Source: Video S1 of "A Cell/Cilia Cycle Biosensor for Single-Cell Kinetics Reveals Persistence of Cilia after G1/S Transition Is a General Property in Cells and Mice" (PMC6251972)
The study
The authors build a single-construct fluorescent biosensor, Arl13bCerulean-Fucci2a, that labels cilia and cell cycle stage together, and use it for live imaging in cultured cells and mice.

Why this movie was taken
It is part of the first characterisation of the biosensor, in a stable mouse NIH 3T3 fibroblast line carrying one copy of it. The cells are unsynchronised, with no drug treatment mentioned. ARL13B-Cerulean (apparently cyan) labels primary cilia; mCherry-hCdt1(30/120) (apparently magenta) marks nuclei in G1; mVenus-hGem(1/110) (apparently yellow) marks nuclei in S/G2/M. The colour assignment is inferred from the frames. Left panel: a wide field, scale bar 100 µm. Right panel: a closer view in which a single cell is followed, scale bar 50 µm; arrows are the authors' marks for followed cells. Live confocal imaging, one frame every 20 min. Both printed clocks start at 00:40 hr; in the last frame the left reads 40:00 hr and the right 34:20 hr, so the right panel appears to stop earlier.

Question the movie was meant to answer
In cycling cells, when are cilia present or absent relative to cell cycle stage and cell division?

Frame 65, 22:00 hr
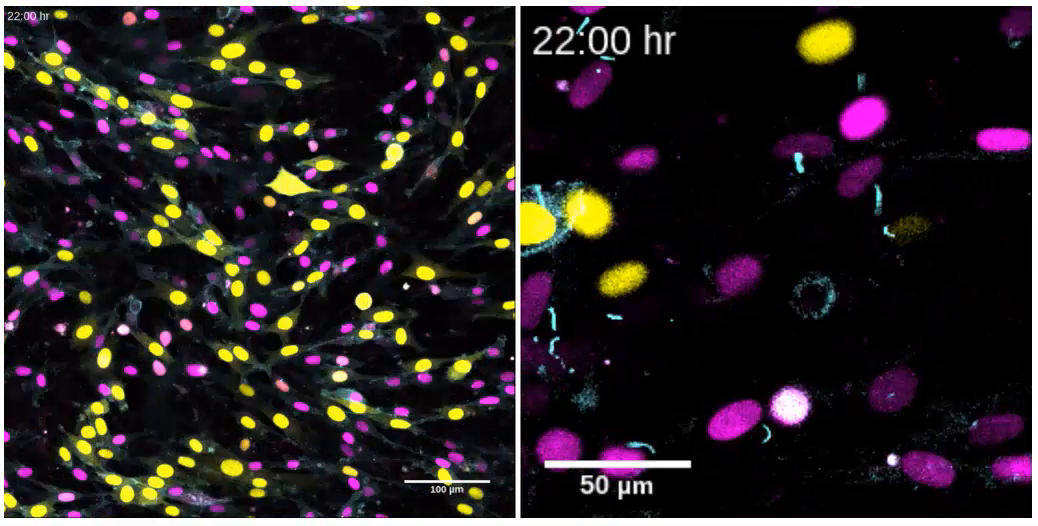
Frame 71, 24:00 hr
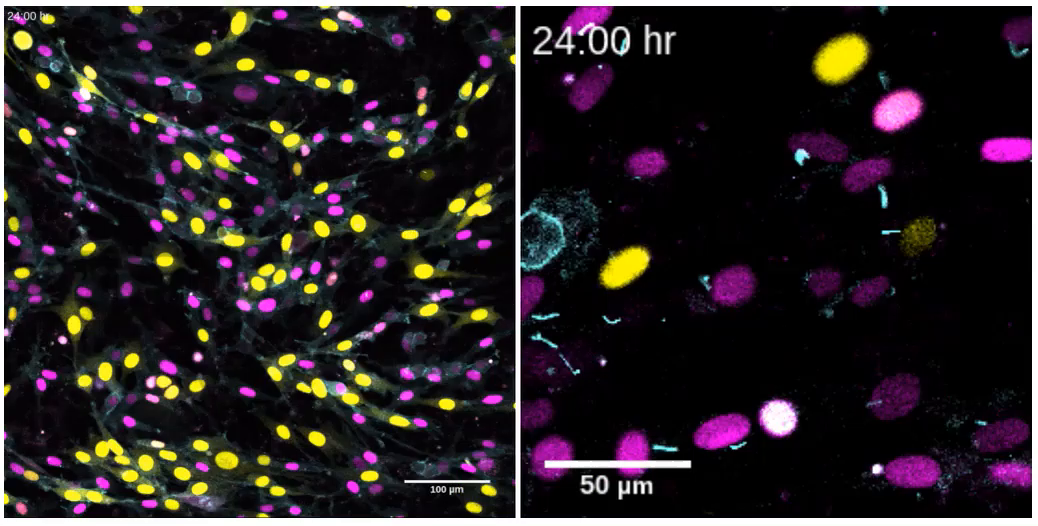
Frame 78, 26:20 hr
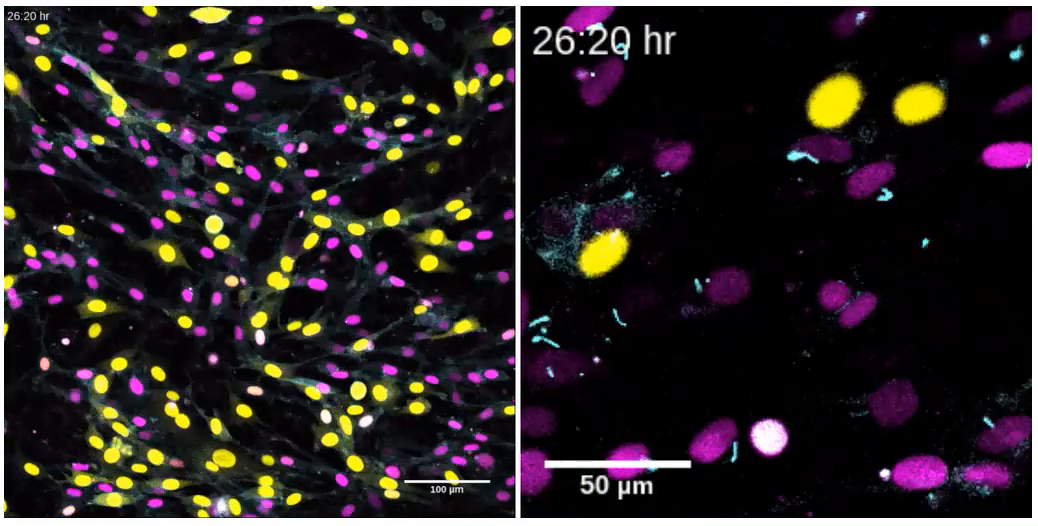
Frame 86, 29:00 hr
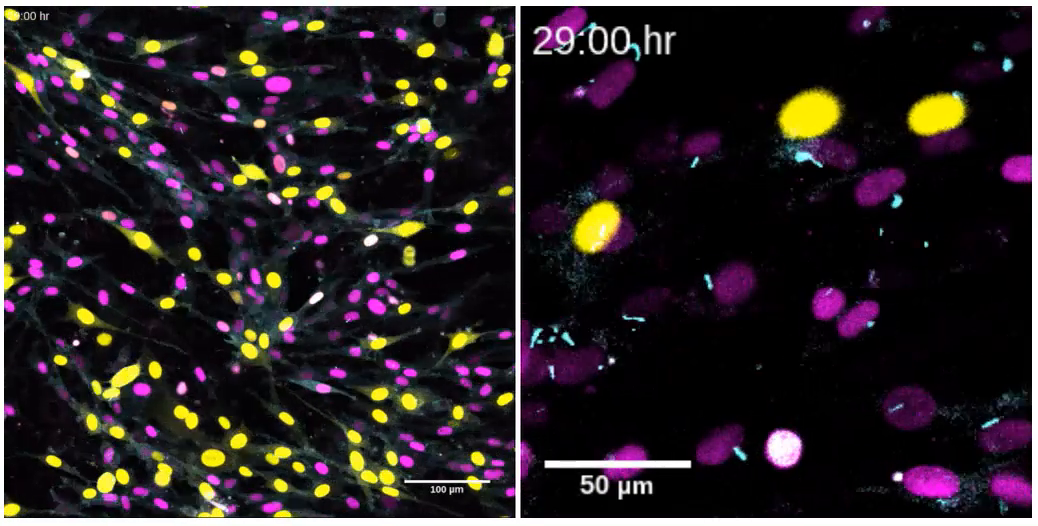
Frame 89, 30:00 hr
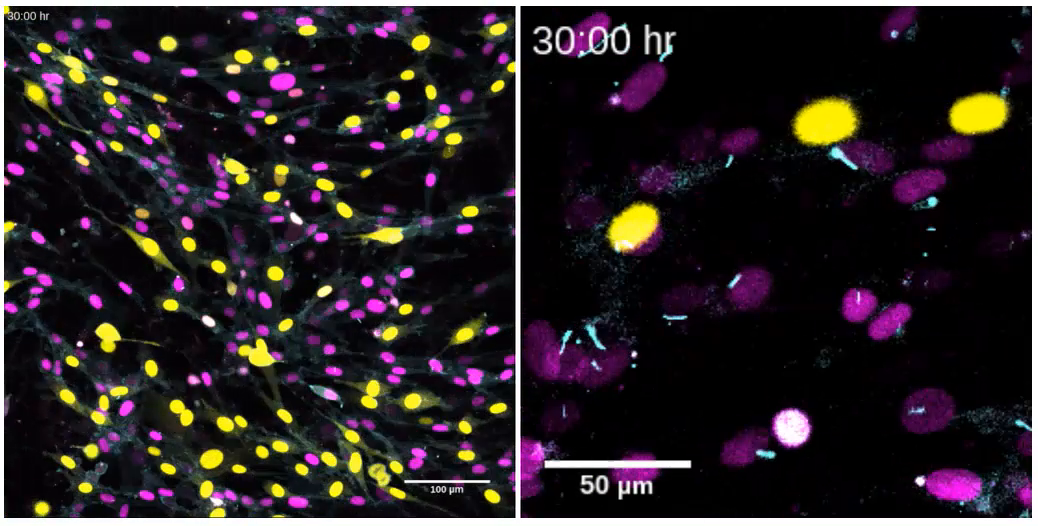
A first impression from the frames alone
A cilium may be assembled or extended within S/G2. Seen: after the switch this hGem nucleus is fairly isolated at 22:00-25:20 with no definite ARL13B rod. A bar lies over it from about 26:20 and projects from its lower edge at 34:20, when it is still hGem-positive. Inference: S/G2 may permit ciliogenesis or marked extension, not only retention of a G1 cilium. A tiny mark at the nuclear tip near 18:20-20:40 could instead be a short or end-on cilium. A G1 nucleus passing underneath is another possible source.

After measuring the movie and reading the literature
Fibroblast gains a visible cilium after G1
One mouse fibroblast with no clear cilium in late G1 or for about six hours after entering S/G2 then gained a rod about 5 micrometres long that stayed with it; the authors already plot such late starts to cilium formation.

A primary cilium is usually thought to be built in G1 and taken apart before mitosis. The first reader suspected that one fibroblast gained or extended its cilium after leaving G1. The decisive test, a full-depth stack with a basal-body marker, is not available, so this remains one cell seen at unknown depth.

The nucleus changes from hCdt1 to hGem over frames 56-61. At the main threshold no rod touches it in any of the 33 frames from 43 to 75, about 11 h. The closest rod in that time goes with another, dimmer nucleus. A short rod appears at frame 76, reaches about 5 µm at 77 and is still there at 102. A looser threshold does pick up a faint edge mark in five frames between 70 and 75, so the start is less sudden than it looks.

A G1 nucleus does slide underneath, as the reader feared, but two rods, not one, lie over the yellow nucleus. A neighbouring division at about frames 68-70 leaves the young G1 nucleus. The second rod starts as a spot at frame 78 and lengthens over about two hours. The rods touch at 91-92, then part: one leaves with the G1 nucleus, the other stays with the hGem nucleus. No-swap steps are 4.7 and 5.3 px against 16.6 and 8.6 px for a swap. Either way the hGem cell ends with a rod that was not visible at frame 75.

Focus is the main alternative, about 18%. A ciliated S/G2 cell in the same view scores a rod in 44 of 44 frames and another in 13 of 13, while one without a clear rod scores 0 of 21. These make an 11 h absence through focus unlikely, not impossible. Abrupt arrival and flat length fit fast outgrowth or a tilt into view, so elongation during S/G2 is not shown. Of four S/G2 cells scored, only this one gains a rod. The wound movie adds one similar candidate, also preceded by a faint edge mark.

The biology is in the source paper. The authors report, to their surprise, cilia formation beginning from early G1 to mid S/G2/M, and of 40 events in Figure 2C I read about 12 as starting in S/G2/M. Figure S7 shows presence only. The paper also warns that matching cilia to cell bodies is difficult. Nek2 and Kif24 are described as an S/G2 brake on new cilia; this cell does not test it.

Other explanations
1) A cilium already present but out of focus or end-on until frame 76: about 18%. For: abrupt arrival, flat length, faint mark at 70-75. Against: 11 h without a rod, while a neighbour's cilium stays visible when its own nucleus fades and the central cell scores 44 of 44; those controls are other cells, possibly at other depths. 2) The rod belongs to the G1 nucleus passing underneath: about 4%. For: overlap at 80-93. Against: afterwards that nucleus carries its own rod and one stays with the hGem nucleus for frames 94-102. 3) A third, unseen cell or a shed fragment: about 3%. Against: within or at the edge of the nucleus for 27 frames; not excluded without cell outlines. 4) Display or compression artefact: below 1%; at 102 the rod projects as cyan outside the saturated nucleus.

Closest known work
PMC6251972 (source, opened): same cell line and same event, ciliation starting in S/G2/M, in Figure 2C; nothing is left as new except this single worked case with its overlap resolved. PMC4545512 (opened, passages): Nek2, an S/G2 kinase, activates Kif24 to block outgrowth of new cilia in proliferating cells, an opposing expectation. PMC6379280 (opened, passages): usual view, assembly in early G1, decline in S/G2. PMC6699714 (opened, passages): cilium loss by shedding; no S/G2 assembly in the passages read. PMC3491994 and PMC3781298: search openings only.

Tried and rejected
Bar belongs to the underlying G1 nucleus: rejected, two rods exist and go to two nuclei. Magenta tip mark as a short cilium: rejected on colour, though it may cause the low-threshold hits at 58-61. Nearby V-shaped rod as this cell's cilium: rejected, it accompanies another nucleus before and after and coexists with both new rods. Large cilium beside a yellow nucleus at frames 90-102, upper right: seen next to a dim hCdt1 nucleus from frame 60, so not a second example. Combined control and mmc3 script gave no output, rerun as two. First focal control failed on a wrong start coordinate, redone. Automated mmc3 survey scored rods in 62% of frames and broke tracks; no rate quoted.

